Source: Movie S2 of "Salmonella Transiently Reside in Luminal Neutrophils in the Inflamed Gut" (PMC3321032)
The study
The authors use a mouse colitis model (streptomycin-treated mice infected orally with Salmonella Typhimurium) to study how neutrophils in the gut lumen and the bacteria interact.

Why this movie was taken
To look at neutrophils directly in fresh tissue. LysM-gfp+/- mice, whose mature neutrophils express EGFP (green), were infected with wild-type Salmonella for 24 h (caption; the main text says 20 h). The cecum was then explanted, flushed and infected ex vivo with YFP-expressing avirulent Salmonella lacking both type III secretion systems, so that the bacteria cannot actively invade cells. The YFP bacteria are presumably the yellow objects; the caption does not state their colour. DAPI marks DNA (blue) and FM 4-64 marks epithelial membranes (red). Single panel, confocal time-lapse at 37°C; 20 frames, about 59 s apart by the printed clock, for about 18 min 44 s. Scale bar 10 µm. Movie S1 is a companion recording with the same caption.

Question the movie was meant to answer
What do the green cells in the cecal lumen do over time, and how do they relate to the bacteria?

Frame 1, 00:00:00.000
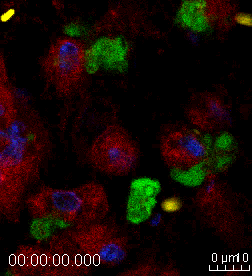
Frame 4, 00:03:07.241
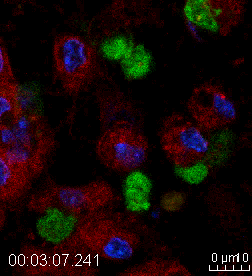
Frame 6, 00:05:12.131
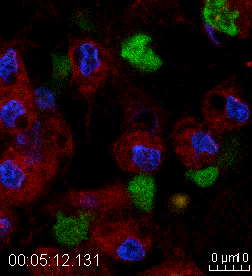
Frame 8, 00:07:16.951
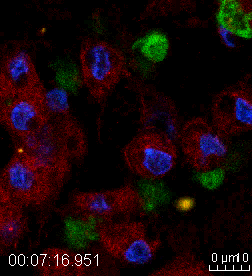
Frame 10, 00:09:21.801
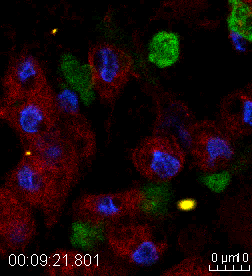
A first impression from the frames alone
Successive neutrophils visit one epithelial cell, and EGFP comes to overlap it. In the frames, the leading mover leaves this cell by about frame 4. The flank neutrophil then appears on the opposite side (frames 5-6) and stretches along it. From about frames 12-14, EGFP overlaps the cell's FM 4-64 area, with further dim EGFP above it and on the other side, and the overlap lasts to the end. The notes treat the two neutrophils separately and do not consider one host cell as a shared target. Neutrophils are known to gather at damaged cells. Here this could be serial inspection, membrane nibbling or clearance of a dying epithelial cell, which is inference. Overlap in z and chance crowding are strong alternatives.

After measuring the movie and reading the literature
Neutrophils brush past and overlap one gut cell
One neutrophil pulls away from a gut lining cell and another slides over or under it until their images overlap; this cell has the most neutrophil signal of the seven measured, but one cell cannot show targeting, and the movie shows no engulfment or lasting transfer of membrane.

Whether this epithelial cell is a target cannot be decided: there are no z-stacks and no death or transfer reporter, and the preference test available is mixed.

The events are real, in 1 cell of 7 measured. With the nucleus held still, the bright neutrophil opens a gap from 1 px in frames 1-2 to 4.5 px in frame 4 and 11-13 px in frames 7-8. A dimmer neutrophil appears on the other flank in frame 5 and moves 4-5 µm over the cell's image. EGFP covers none of the cell's red area in frames 7-8, a quarter by frame 12 and half by frame 17, after over-subtracting DAPI leak. 'Successive' is loose: the first neutrophil's arrival was unseen, and a patch above the cell was there in frame 1.

What does overlap mean? Matched pixel by pixel with earlier frames, red in the overlap keeps 0.79-1.25 of its value, against 0.62-0.95 elsewhere in the cell; the same measure sees red exclusion in the nucleus. The neutrophil has not visibly replaced cell material. The likeliest reading, about 80%, is a neutrophil sliding over or under the cell within one optical section; depth order is inferred. Two results fit less neatly: red falls less under the neutrophil than beside it, and in Movie S1 red is lower in some overlaps (53 against 78 in frame 3), without pixel matching.

Is membrane taken? Red in the flank neutrophil rises briefly to a mean of about 10-11 in frames 13-15 and 17, then ends at 6.4, close to the departed neutrophil's 5.9. A visible red spot in another neutrophil reads far higher.

Is the cell preferred? Across the field, EGFP is not enriched on epithelium. But this cell has the most EGFP of the seven, 0.39-0.44 in frames 15-19 against a random-disc 95th percentile of 0.31. That goes against pure crowding. It was also chosen after the event, its frames are not independent, and the right cell began at 0.34. Crowding is about 60%.

S1 has 1 of 6 cells similarly covered; its overlap disappears in frames 12-15 and returns. Successive visitors were not established there.

The paper, all six figures viewed, reports motile neutrophils and bacterial uptake, not this contact. Fig 3A shows neutrophils at different depths around nuclei. Nearest opened work is PMC6642505, with neutrophils crawling on and entering epithelial cells; PMC9802210 shows colon contacts live. Only a live example in infected cecum remains as new.

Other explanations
1. Drift in z alone bringing a static neutrophil into view (about 10%). For: it appears in frames 4-6 as new nuclei come into focus. Against: it changes shape and moves about 18 px relative to the nucleus in frames 8-17 while nuclear brightness is fairly steady. Drift may explain its appearance, not the whole approach.

2. Attraction to, or serial inspection or clearance of, this epithelial cell (about 8% as an established cause; not excluded). For: highest EGFP of 7 cells, two EGFP objects at once, late values above the 95th percentile. Against: 1 of 7 cells, chosen after the fact; whole-field null negative; the first neutrophil's arrival unseen; the right cell started at a comparable level (0.34); all tracked epithelial cells carry DAPI, so DAPI does not single this one out as dying.

3. Nibbling of membrane (about 2%). For: contact, and brief red maxima of 57-59 in frames 13-14 with means of about 10-11 in frames 13-15 and 17. Against: no lasting rise; the mean is 6.4 in frame 19 against 5.9 in the leading mover. The measure does detect a visible red spot in the lower mover (maxima 130-173 in frames 12-17), though that box also contains neighbouring red cell.

4. Entry into the epithelial cell (about 3%). For: overlap up to half the cell; known elsewhere. Against: no red-free void, while the nuclear void is detected; much of the neutrophil stays outside.

5. DAPI leak into green: rejected.

The percentages are judgements; 1-4 overlap with the main explanation.

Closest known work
Nearest: PMC6642505 (opened, passages): neutrophils adhere to, crawl on and enter mammary, bladder and gallbladder epithelial cells after E. coli or Salmonella. Same: luminal neutrophils on infected epithelium. Differs: other organs, fixed images and EM, true internalisation.

PMC9802210 (opened, passages): intravital LysM-eGFP imaging of mouse colon, PMNs interacting with and migrating between epithelial cells. Same: reporter, live gut imaging. Differs: wounded mucosa, not loose cells in a flushed infected cecum.

PMC10337893 (opened, passages): luminal neutrophils in Salmonella colitis aggregate near epithelium and limit its loss. Same: model. Differs: no contact with single cells found in the passages read.

PMC9239269, PMC5815619, PMC9358840 (openings only): enteroid-neutrophil coculture; neutrophil trogocytosis in other settings.

What is left as new: only a live example, one cell per movie, of neutrophil contact with a luminal cecal epithelial cell in this model.

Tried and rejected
DAPI leak as the cause of overlap: rejected. Field drift as the cause of the gap: removed by nucleus-centred coordinates. Red lost under the neutrophil: not found in the main movie with pixel matching, nuclear void as positive control; found in some S1 frames without matching. Lasting red gain in the flank neutrophil: not found; the lower mover's red spot is a partial positive control. General EGFP enrichment on epithelium: none. Per-cell enrichment: highest at the upper cell, against my crowding reading; I had first used only the whole-field null. A bottom cell was dropped because it lies under the printed clock. The first S1 nucleus positions are extrapolated. A small DAPI nucleus of unknown identity moves with the flank neutrophil.

